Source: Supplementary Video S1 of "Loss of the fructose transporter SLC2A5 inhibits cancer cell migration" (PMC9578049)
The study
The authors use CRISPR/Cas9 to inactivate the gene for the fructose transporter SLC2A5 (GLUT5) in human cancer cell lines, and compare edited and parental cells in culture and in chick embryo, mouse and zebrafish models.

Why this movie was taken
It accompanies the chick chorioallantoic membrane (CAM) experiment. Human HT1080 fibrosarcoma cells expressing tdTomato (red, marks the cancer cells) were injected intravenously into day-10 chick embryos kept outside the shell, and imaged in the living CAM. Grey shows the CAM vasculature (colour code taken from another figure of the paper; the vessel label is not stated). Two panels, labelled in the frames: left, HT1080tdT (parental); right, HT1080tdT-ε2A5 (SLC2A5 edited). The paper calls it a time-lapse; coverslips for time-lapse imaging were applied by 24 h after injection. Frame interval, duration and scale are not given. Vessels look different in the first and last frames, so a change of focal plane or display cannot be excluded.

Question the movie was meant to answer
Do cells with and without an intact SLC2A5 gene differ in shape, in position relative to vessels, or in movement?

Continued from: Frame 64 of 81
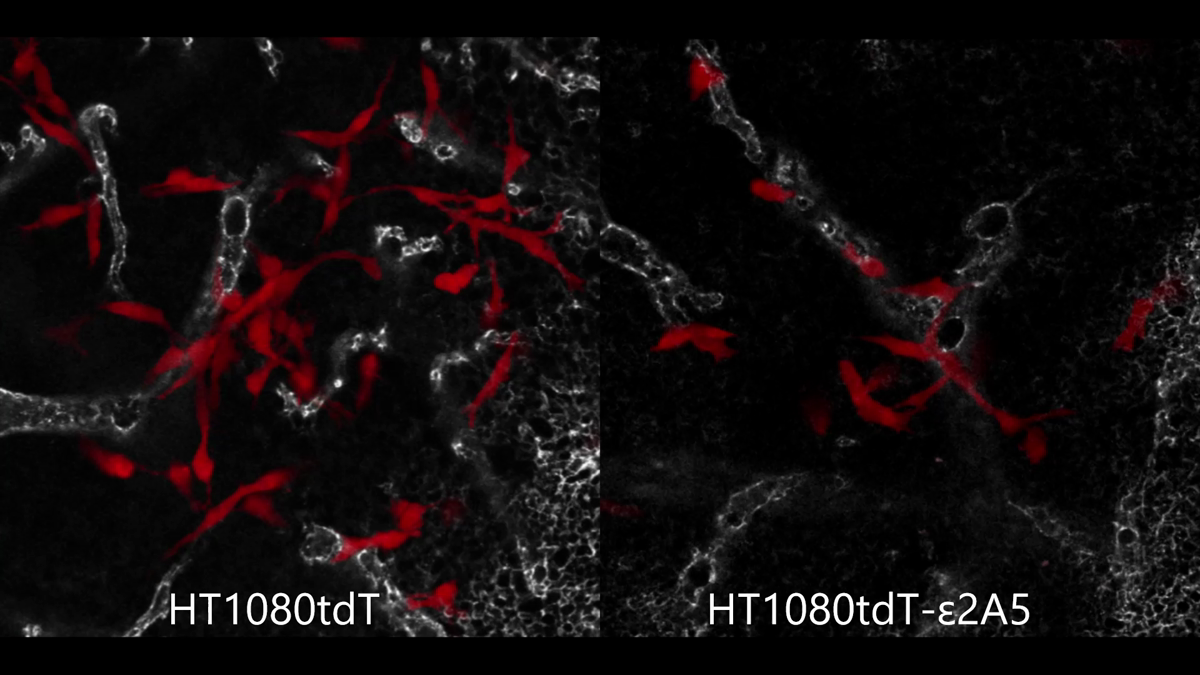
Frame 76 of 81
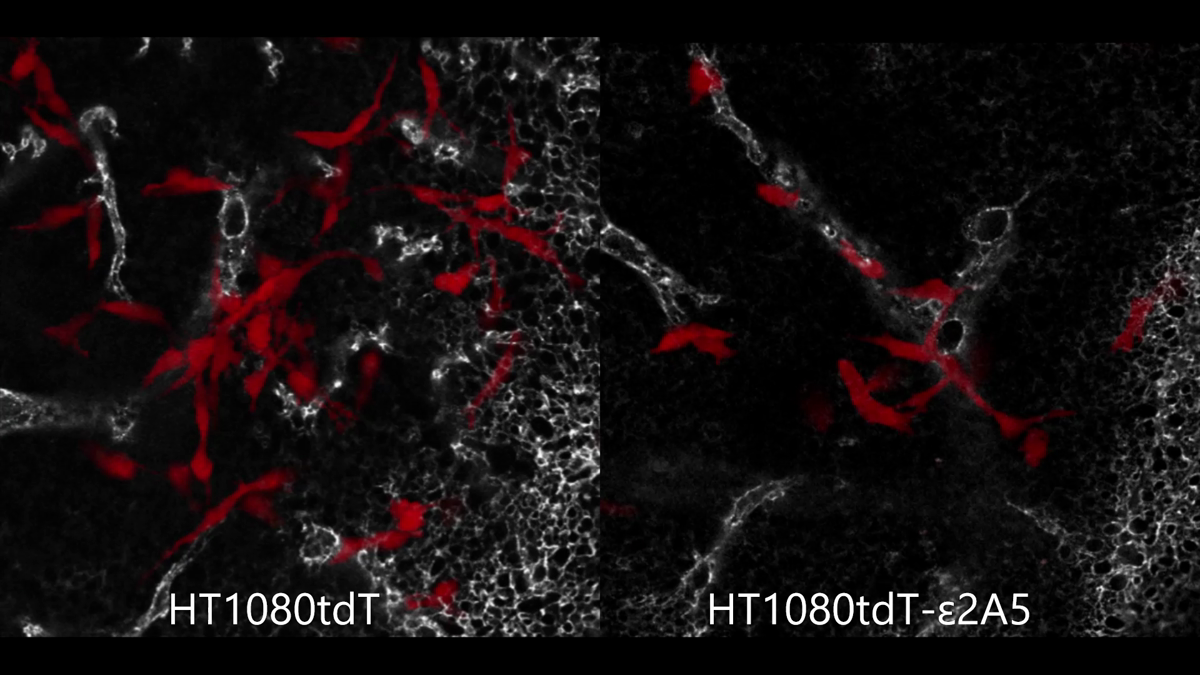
Both populations become almost still in this interval, keeping their attachments and nearly all their arms, even though the optical slice swings up and down through the membrane. Because earlier stretches of equal length at a steadier depth showed far more reshaping, this is probably a real loss of cell activity. The narrow parental side vessel keeps thinning, to about half its early width, and the forked side vessel in the edited field also narrows. Falling perfusion, or stress from repeated imaging, could slow cells and vessels together, but neither is measured.

Parental honeycomb ends by reappearing abruptly, a focus change; in the edited field it builds gradually along one margin, as a slow tilt or drift would produce. The strap-shaped parental cell dims and honeycomb overlies it whenever the plexus sharpens, so it probably lies just underneath. Fine threads near the coiled capillary instead strengthen in surface slices, suggesting processes that reach upward.

The probable daughter pair stays joined and heart-shaped, so respreading has stalled, perhaps as part of the same slowdown; the first pair had already elongated. The edited rod beside the upper vessel keeps contact with its wall, with at most a slight further shift. No difference in net migration emerges.

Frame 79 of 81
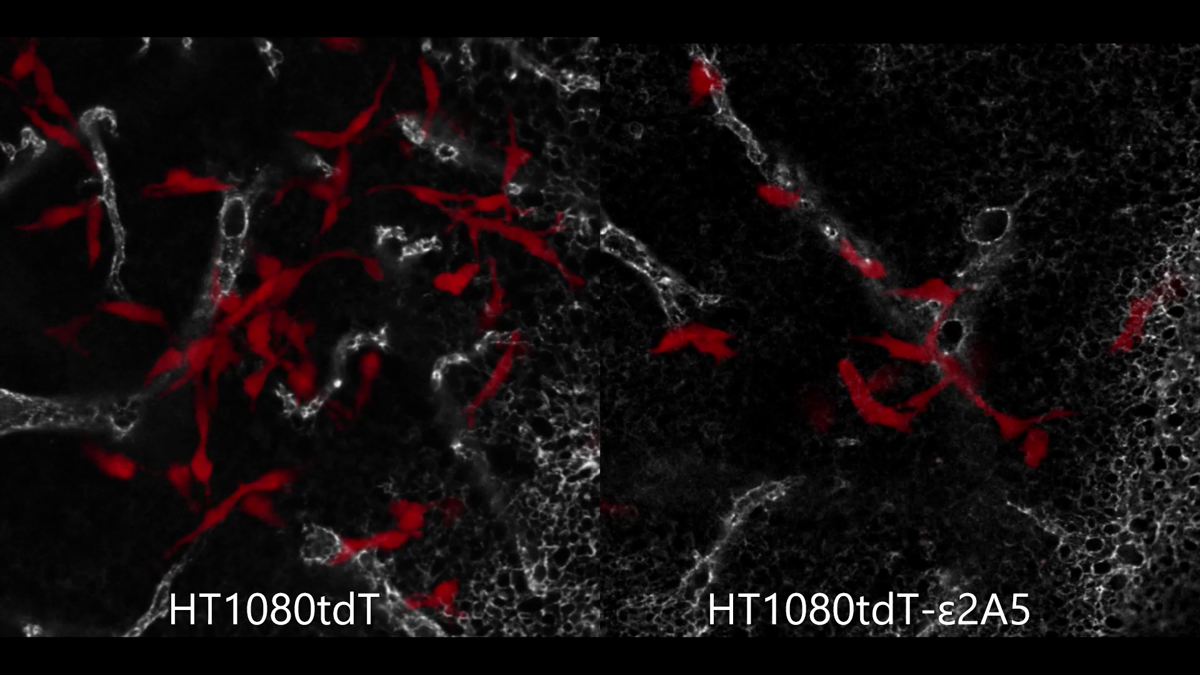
Cells in both populations stay attached where they were, with almost no reshaping, while the parental slice drops again to just below the plexus. Honeycomb recedes and a short vessel beside the strap-shaped cell continues into a dim trunk, as expected for a stromal vessel feeding or draining the capillaries above. The strap-shaped cell shows more clearly as the honeycomb over it thins, supporting its place just under the plexus. Its upper end overlaps that vessel's junction with the plexus, but contact is unproven. Threads near the coiled capillary dim here, again suggesting that they reach upward.

The narrow parental side vessel remains about half its early width at this depth too, which favours true thinning over a plane effect. The probable daughter pair remains one heart-shaped body, so the daughters have not respread. Edited cells keep their shapes and contacts around the branching vessel, whose ring-shaped sections have lumens free of tdTomato.

Near the movie's end, both populations have remodelled with little net displacement and then largely stopped. Parental cells still look more elongated and edited cells often more compact, but one field each cannot attribute this to SLC2A5.

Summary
Human HT1080 cells carried into the CAM by blood have lodged in the stroma between the capillary plexus and its supplying vessels, many apparently already outside vessels at frame 1. The file shows 27 distinct images, each held for three frames; the interval is unknown, so times are frame numbers. Most cells stay anchored and remodel their arms, as expected when adhesions and actomyosin extend and withdraw protrusions. Parental cells are mostly spindle-shaped or branched, in an overlapping network around an upright vessel; edited cells, fewer and often more compact, surround a branching vessel. Two parental cells probably divide: one rounds and becomes two bodies by frame 37, which respread by 52; another rounds by 37, splits by 55 and stays heart-shaped to 79. One edited cell leaves the wall it abutted (frames 7-25), returns along the vessel (28-40), and finally stretches against it (52-64). A long edited arm that shortens (19-28) is probably a second cell contracting, because a dim separate body remains. The honeycomb comes and goes with focus, but some narrow vessels thin late in both fields, and from about frame 60 cells in both become nearly still.

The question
The movie answers this partly. Shape differs most clearly: parental cells are generally longer and more branched in frames 1, 37, 52 and 79, whereas several edited cells are compact, though others form long strands along their vessel. Position is suggestive only: edited cells cluster around one branching vessel, but parental cells also crowd a vessel, and overlap cannot separate inside, on or beneath the wall. Movement shows no clear difference. The largest excursion is the edited cell's, about two-thirds of its length out and back; a parental cell at the lower edge creeps about half its length one way (10-52). Both divisions are parental, too few to compare. One field each, unequal cell numbers and changing depth prevent attributing these differences to SLC2A5.

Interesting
First, both populations stop reshaping in the last third: shapes over equal stretches are far more alike there than earlier, even as focus swings. Meanwhile a parental side vessel halves in width (about frames 49-79) and an edited forked vessel loses about a third of its width. Failing perfusion or light damage could cause both; strong illumination is known to prolong mitosis (PMC10620154). Confidence is high for the stillness, moderate for the thinning, low for the cause. Flow imaging and fields exposed less often would test it.

Second, the first pair of daughters respreads within a few images along their mother's line, as daughters guided by retraction fibres do in culture (PMC7614879), while the second pair, dividing later, does not. Confidence is high that they differ, low on why. A chromosome label and many divisions in both genotypes would show whether late division, local matrix or failed cytokinesis explains it.

Third, a dark, sharply bounded oval persists at the edited field's vessel fork (frames 1-79), bordered by tumour cells. It could be a lumen in section or a tissue pillar of intussusceptive vessel splitting, the main mode of CAM vessel growth at embryonic days 8-12 (PMC4821564). Confidence is low; perfused dextran would fill a lumen but not a pillar.

